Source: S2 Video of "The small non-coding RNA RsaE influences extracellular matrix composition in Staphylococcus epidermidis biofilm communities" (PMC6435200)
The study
The authors ask what RsaE does in S. epidermidis, a bacterium that forms biofilms on medical devices, using variants of a clinical isolate that differ in their biofilm matrix, reporter genes and RNA analyses.

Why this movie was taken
To follow rsaE promoter activity in a living biofilm together with a DNA stain. The strain is PS10, which makes a polysaccharide (PIA) matrix, carrying a plasmid with the rsaE promoter fused to the Cerulean gene. Light blue: bacteria with an active rsaE promoter. Red: Ethidium Homodimer (III in the methods, II in the caption), in the medium throughout, marking extracellular DNA and dead cells. Other bacteria are not shown; there is no transmission channel. Single 3D confocal view in a box, seen obliquely; stacks in 1 µm steps, every 30 min for about 19 h at 30°C (caption says 20 h). Printed clock runs 0:00:00 to 18:30:02 (h:min:s). Scale bar 10 µm.

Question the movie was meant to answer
Where and when are the rsaE promoter signal and the DNA stain seen as the biofilm grows, and how do the two relate in space and time?

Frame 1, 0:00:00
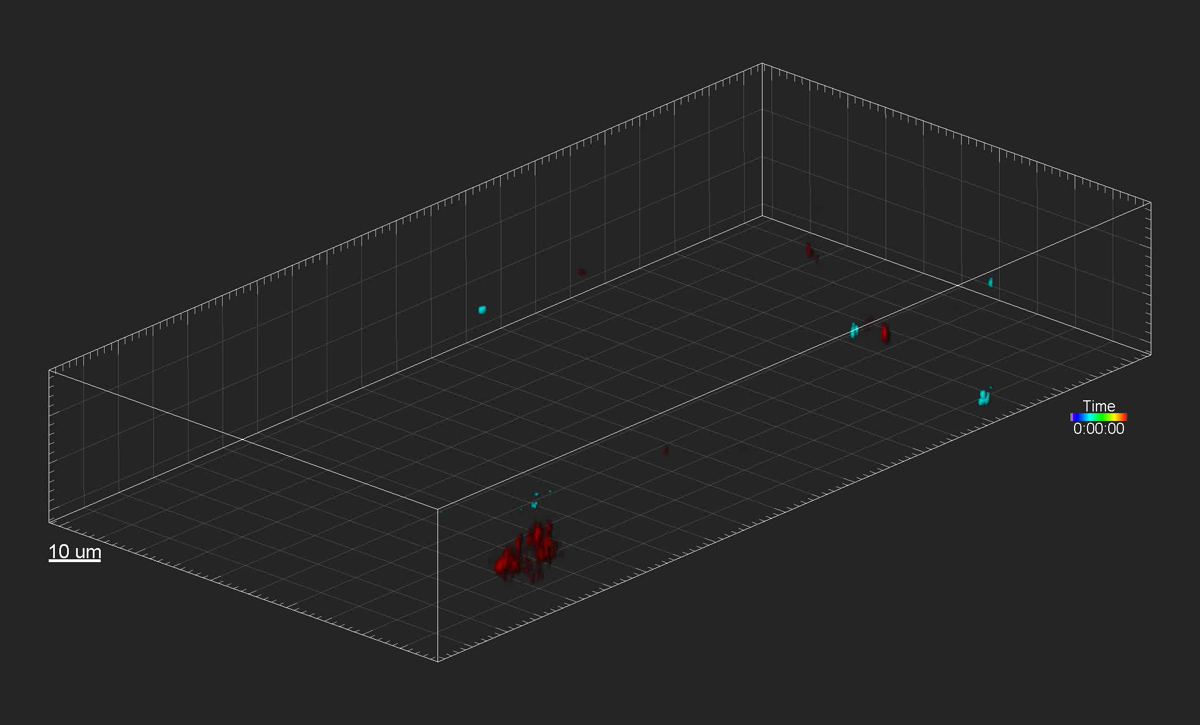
Staphylococcus epidermidis builds biofilms by attaching to a surface, dividing and holding its daughter cells together in a matrix. In PS10 the main glue is PIA, a sticky polysaccharide. Other work shows that extracellular DNA in S. epidermidis biofilms depends on the autolysin AtlE, and that PIA helps keep this DNA among the cells (PMC11579364). RsaE is a small RNA that, in S. aureus, blocks ribosome-binding sites on mRNAs and tunes central metabolism, including the TCA cycle (PMC4409812). Cerulean reports cells that have switched on the rsaE promoter; because the protein must mature and is probably stable, it records recent history more than instantaneous activity. Ethidium homodimer cannot cross intact membranes, so it marks dead cells and free DNA. The movie asks whether these two states arise together, apart or in sequence.

At the start, very few bacteria show rsaE promoter activity, only scattered single cells or tiny groups. Exposed DNA is concentrated in one cluster roughly 10 µm across, with a few isolated spots elsewhere. Some faint Cerulean specks lie beside that cluster, but the signals mostly occupy separate places. The empty-looking base is not empty: the paper's companion view of this same field, which shows all bacteria, has several hundred cells and small groups scattered over it, and a dense bacterial aggregate where the stained cluster lies. Most bacteria are therefore neither promoter-active nor stained, and the cluster is probably the dead part, or the DNA, of a clump carried over from the inoculum.

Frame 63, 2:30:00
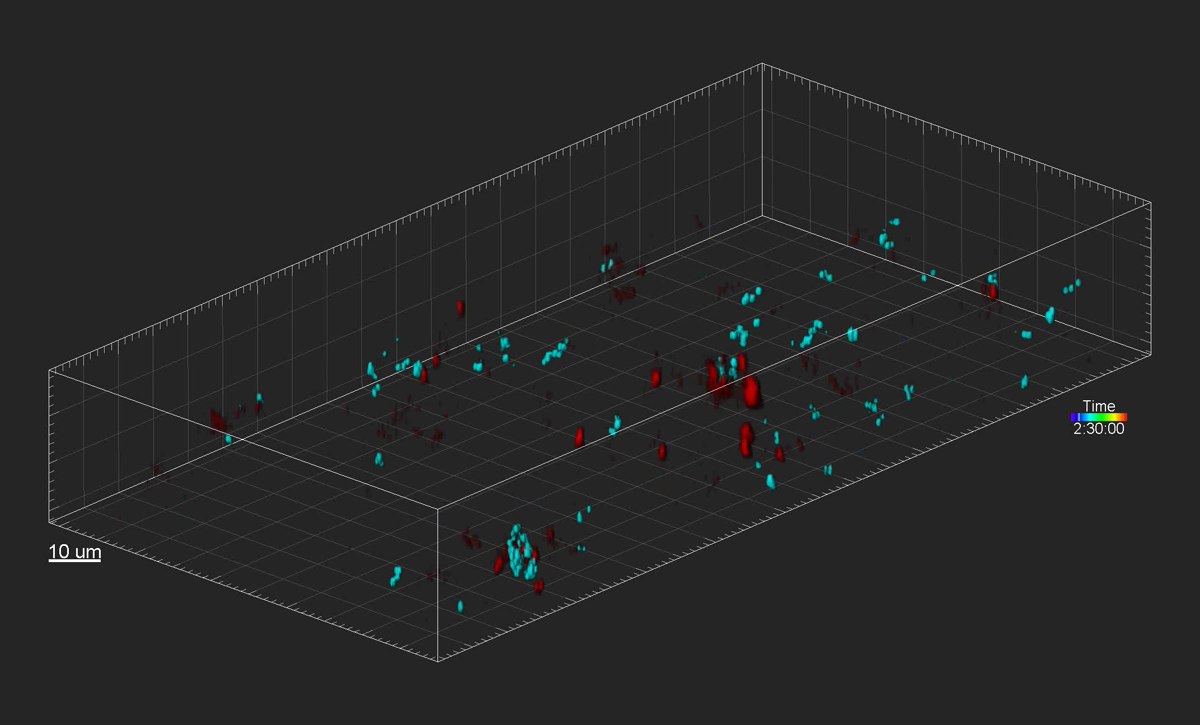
More bacteria now show rsaE promoter activity: seven or so positive spots have become more than fifty single cells and small groups along the base, with the steepest rise in the last half hour. The companion view of this field suggests why. From 1:00 to 2:30 the bacteria on the base increase about four-fold, and positive ones increase about as much, staying near 3% of the objects that can be counted. The rise therefore needs no wave of promoter activation. The total doubles within the half hour to 1:30, which is too fast for division alone, so cells settling from the medium probably add to growth. Many early spots change place between time points, suggesting loose attachment, though a few stay put.

The original DNA-stained cluster did not turn into the Cerulean-rich one now near its site. It disappeared between 1:00 and 1:30, and the companion view shows the whole bacterial aggregate leaving with it, so it detached rather than lost its dye. A mixed clump, already about 10 µm across, appeared by 2:00, so it probably arrived preformed, perhaps held by PIA.

Another stained clump, present since 0:30 and also inside a bacterial aggregate, persists centrally and now has more Cerulean-positive cells against it. Stained spots have also multiplied, consistent with new lysis or settling dead cells. The two signals are often neighbours but remain largely separate, so no sequence from promoter activity to death is shown.

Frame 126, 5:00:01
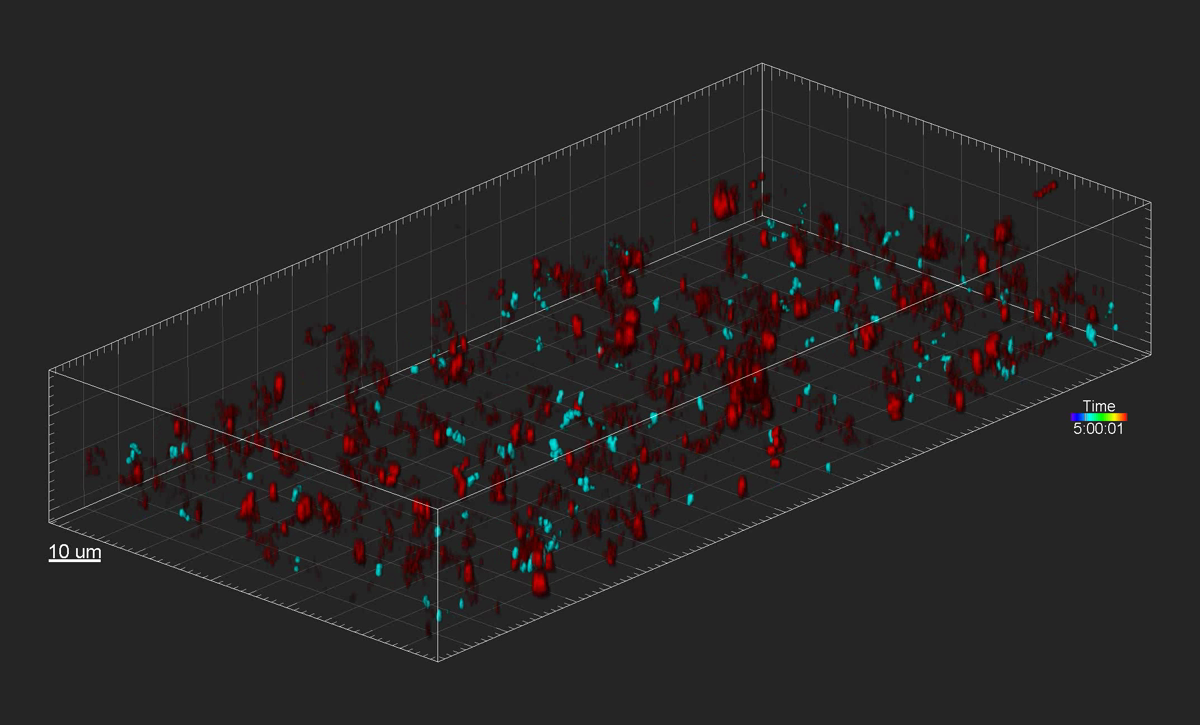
The biofilm now gains exposed DNA much faster than it gains bacteria with an active rsaE promoter. Stained bodies rise from a few dozen to hundreds, increasing at every time point across the base, while Cerulean-positive cells stay scattered and less than double. The companion view of this field shows bacteria already covering most of the base by 3:00, nearly all without Cerulean, so the stain appears within a dense, promoter-silent population. Lysis there probably supplies much of the DNA, though settling dead cells could add to it. The many faint patches may be released DNA, perhaps on the surface of living cells, or cells only partly permeable to the dye.

Several bright stained bodies hold their positions and the central clump enlarges, suggesting anchorage, probably by PIA. Most Cerulean-positive cells still change place, so individual fates cannot be followed. The central clump has lost most of its Cerulean-positive cells by 3:30, and the Cerulean-rich cluster near the front loosens as stained bodies appear among its cells. Death of positive cells could explain this, but so could dispersal. The signals intermingle, yet rarely coincide.

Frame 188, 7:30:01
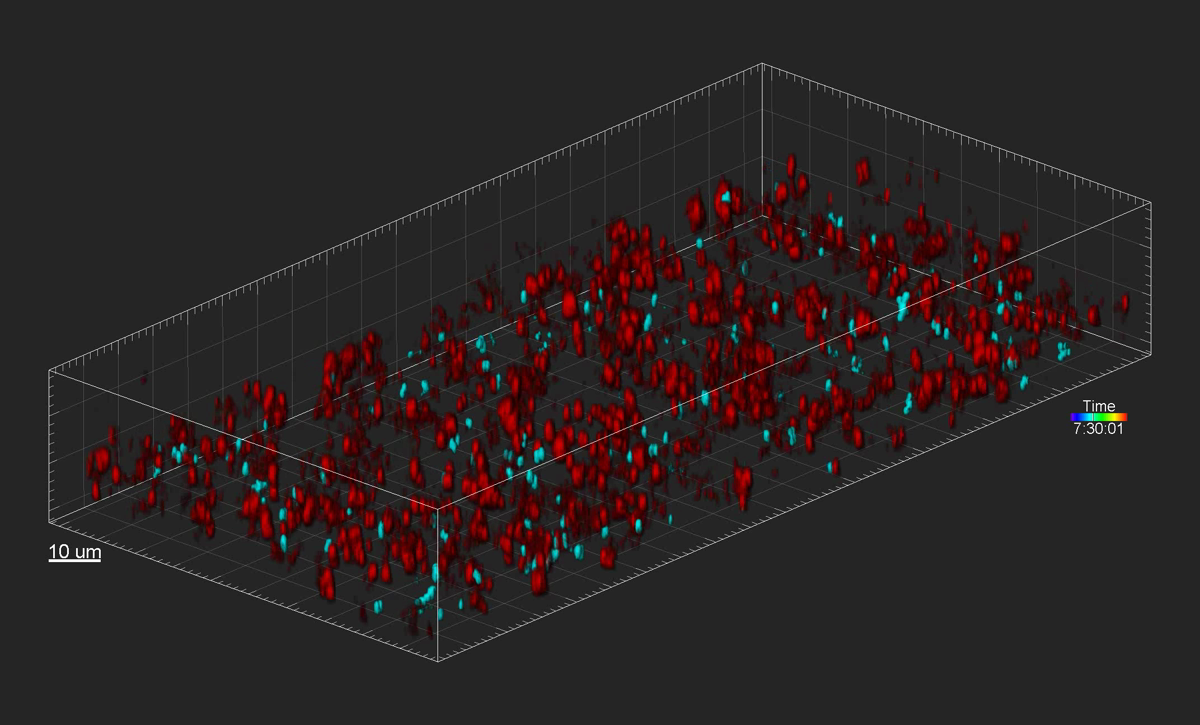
The biofilm keeps building up exposed DNA, now mostly on structures that stay in place, while bacteria with an active rsaE promoter remain a sparse minority. Stained bodies become larger and brighter throughout, filling gaps along the base. Many faint patches from the middle of the interval are bright in the same positions by 7:30, and the stained pattern barely shifts over the last half hour. This favours local lysis, progressive dye entry or DNA collecting on anchored cells, with settling of dead cells a smaller contribution. PIA is probably holding these groups, and released DNA may help, but neither role is tested here.

Cerulean-positive cells increase by only about a quarter, but they are becoming anchored too. Until about 5:00 roughly three in ten recur at the same spot half an hour later; from 5:30 about two thirds do, and by 7:00 nearly four fifths. The biofilm thus fixes both kinds of cell at about the same time, before the stained layer closes. The Cerulean-rich cluster near the front persists as a looser group of positive cells around and among bright stained bodies. Positive cells often lie beside stained ones but seldom overlap clearly, so promoter activity appears near exposed DNA without being shown to precede death.

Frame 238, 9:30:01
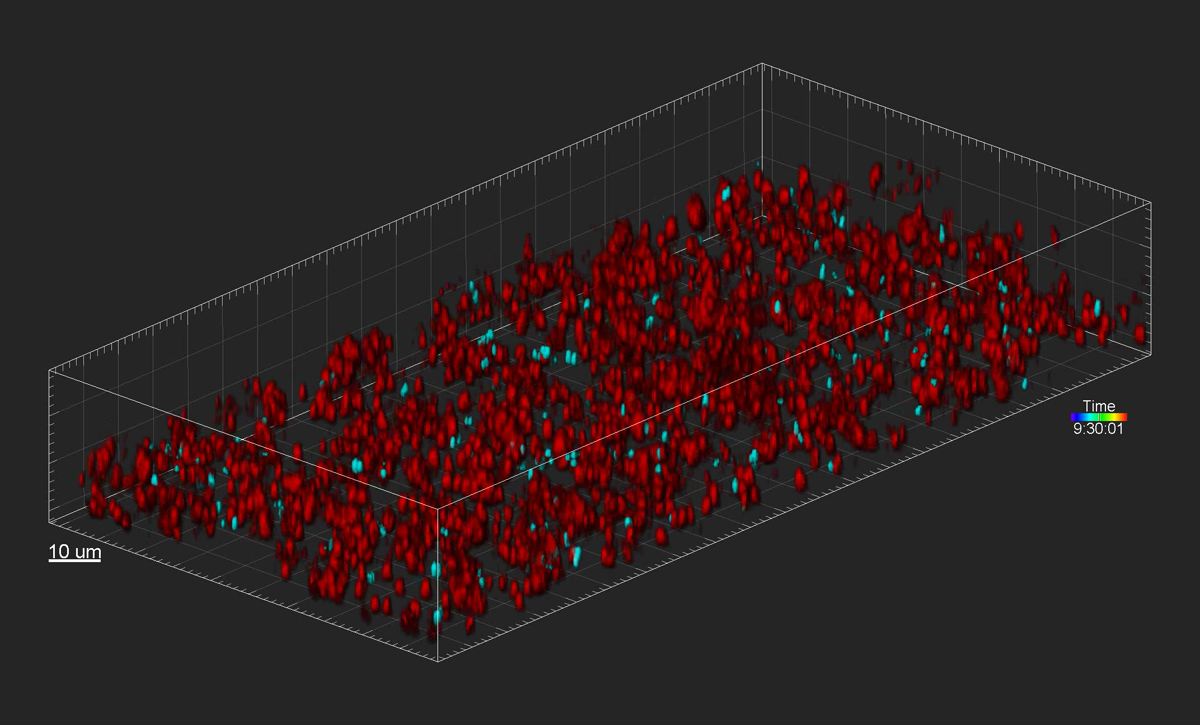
The biofilm is closing its DNA-stained patches into a nearly continuous layer, while bacteria with an active rsaE promoter stay a sparse minority. Stained signal increases at every half hour, and many faint patches from 7:30 become bright. New bodies mostly fill gaps between older ones, and the layer spreads sideways more than it thickens. The older groups hold their places, so lysis or dye entry within an anchored population still fits better than settling alone. Not every stained body need be a dead cell, since released DNA could coat living neighbours.

Visible Cerulean-positive cells look fewer by 9:30, but this is mostly concealment. The companion view of the same field shows further positive cells behind or within the stained bodies, and the two views together hold somewhat more positive cells at 9:30 than at 7:30. The promoter-active minority is therefore being enclosed by stained material rather than lost. A small positive group recurs in a lightly stained gap throughout and gains positive neighbours from about 9:00. A bright group at the near corner is gone by 8:00, before stain fills in there and in both views, so it probably left. Positive cells therefore sit between and beneath stained bodies, still without a traceable conversion from one state to the other.

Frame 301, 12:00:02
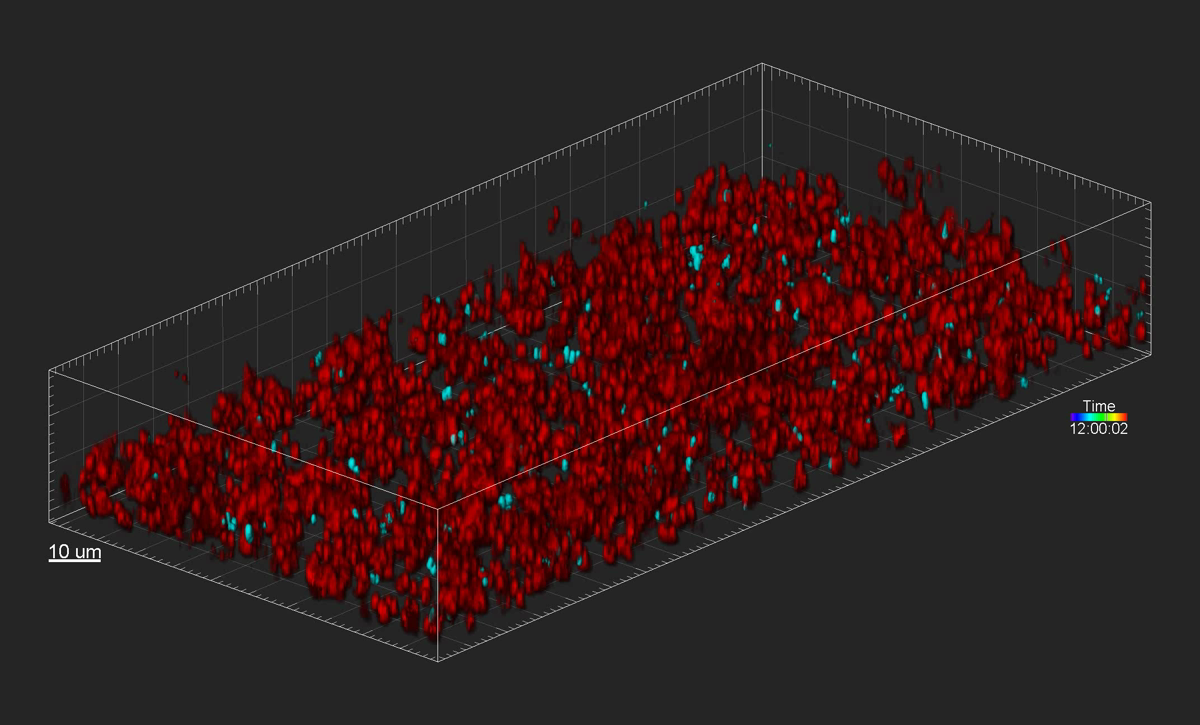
The biofilm is packing its base with exposed DNA, so the separate stained patches of 9:30 are now almost one layer. Stained signal increases at every half hour, mainly in the remaining gaps, while the older bodies stay put and the layer thickens little. Continued lysis or dye entry among anchored cells probably drives this, with released DNA perhaps coating living neighbours.

Bacteria with an active rsaE promoter remain a sparse minority, but most are held in place. One small group in a lightly stained gap, and a single cell farther back, stay positive for all 2.5 h without visibly becoming stained. Recent promoter activity therefore does not commit a cell to prompt death. A bright spot at the near edge is still there at 11:30 and 12:00, smaller and partly covered by a stained neighbour. The companion view of this field shows that covered cells keep their Cerulean. The Cerulean-rich group near the front is almost hidden by stain here by 11:30, yet in that view it is intact, in the same place. Across the two views positive cells rise a little from 9:30 to 12:00, although fewer are visible here. A compact positive cluster appears only at 12:00, in both views, either arriving or switching on together.

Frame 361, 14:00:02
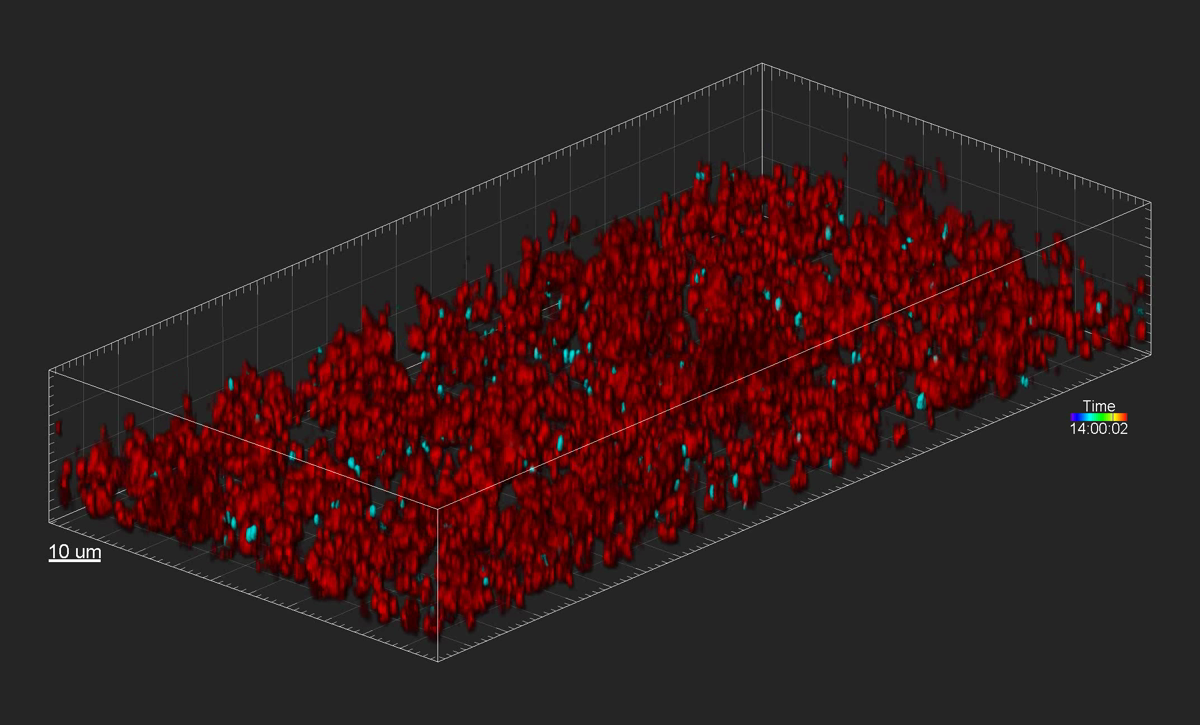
The biofilm is filling the last openings in its DNA-stained layer. Stained bodies are added mostly between older, fixed ones, and the layer becomes denser far more than it becomes taller. Lysis or dye entry among anchored cells still fits best, with DNA perhaps coating living neighbours.

Bacteria with an active rsaE promoter hold steady. Fewer are visible here by 14:00 because the stain covers them, but in the companion view of this field about 170 to 180 positive cells and groups remain, over twice as many as show between the stained bodies. The compact cluster seen at 12:00 is smaller and displaced by 12:30 and gone from there by 13:00, so it was more likely a loosely held arrival than cells switching on together. In contrast, the group in the lightly stained gap and several single cells along the near side stay positive in place throughout, again arguing against prompt death.

Toward the near end, a small pair of positive cells looks paler from 12:30, as if the signals overlap, then loses visible Cerulean by 14:00. The companion view still shows Cerulean there at 14:00, so stained material has covered a cell that keeps its reporter; this is not a positive cell lysing and emptying.

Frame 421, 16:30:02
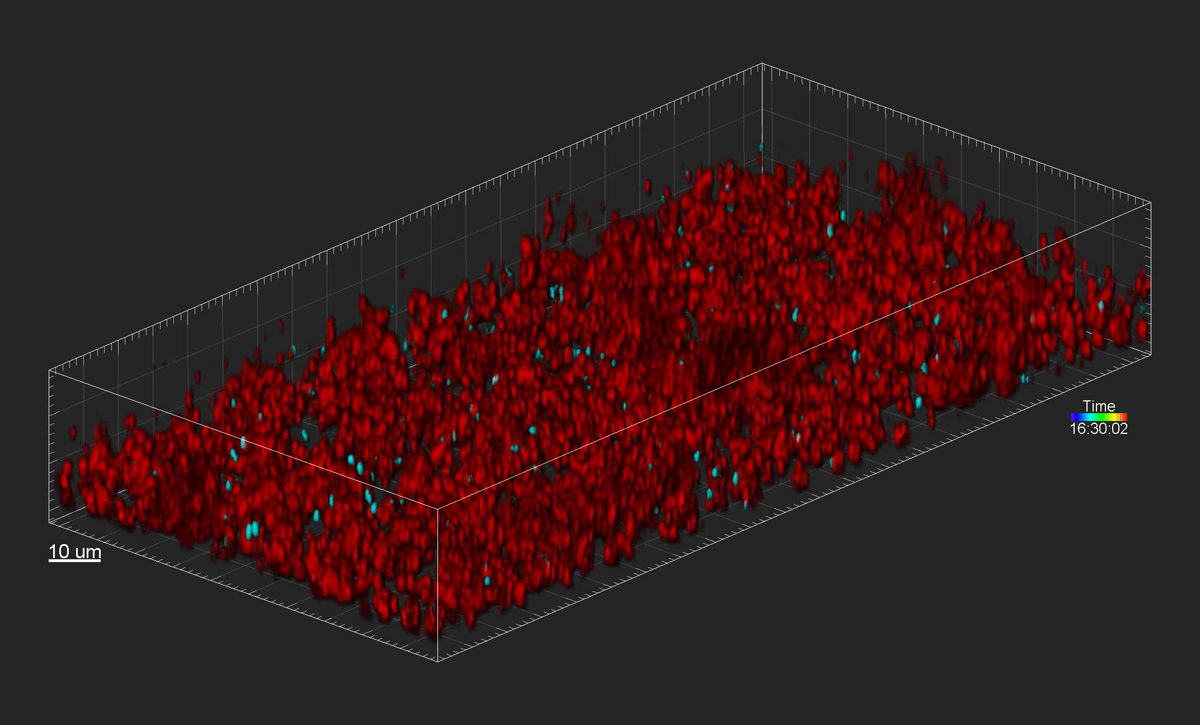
The biofilm's DNA-stained layer is now close to saturating: a few bodies are added in and around the remaining openings, but the layer barely changes in shape and rises only in places. Most lysis, or dye entry into dying cells, probably came earlier, although so dense a stain could hide further additions.

Bacteria with an active rsaE promoter remain a sparse minority, with local turnover. Their total can no longer be followed, because from 14:30 bacteria crowd the companion view densely enough to hide positive cells there too. Beside an opening near the front end, new positive cells appear in the gap between a fixed pair and a fixed single cell, faintly at 14:30 and as a short string by 16:30. Division or newly activated neighbours could explain this; loosely held arrivals could too. In contrast, a central row of three holds until 15:00, then rearranges by 15:30, leaving a couple of smaller positive cells near its site at 16:30.

One positive cell near the middle keeps its place but looks paler from 15:30, as if the two signals overlap. This is a candidate for a positive cell losing membrane integrity, but DNA coating or a stained neighbour in line with it could look the same. Most anchored positive cells show no such change.

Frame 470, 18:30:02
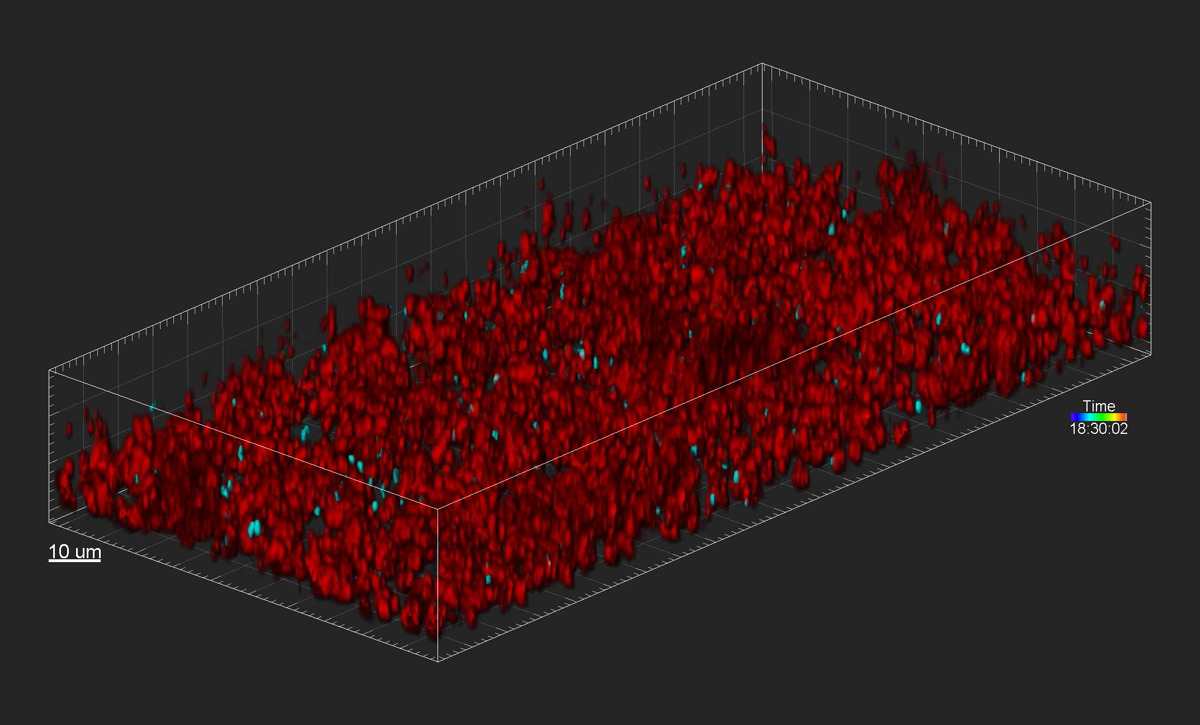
The biofilm has nearly stopped adding exposed DNA: its stained layer keeps almost the same shape and height, although signal this dense could hide continuing lysis. Bacteria with an active rsaE promoter remain a sparse, changing minority among the stained bodies, and the companion view of this field shows at least as many again beneath them. Among these is the Cerulean-rich group near the front, still positive in the same place though wholly covered by stain here.

The pair near the front end persists and an extra positive cell appears beside it at 17:30, but the string below loses its middle cells by 18:00 and is only fragments by 18:30. Positive cells in a central opening become more visible from about 17:30, while a group toward the far long side shrinks after 17:30 in both views. Local activation, division or arrival could produce the gains; death, departure or reporter loss could produce the losses.

The pale cell near the middle still has both signals after three hours. A permeabilised cell would probably leak Cerulean, so DNA coating or a stained neighbour now looks likelier than rapid lysis. Another pale spot appears centrally by 18:00.

Overall, rsaE activity appears early in a small fraction of cells, while exposed DNA accumulates around and over them. Their proximity does not show that RsaE causes DNA release or death.

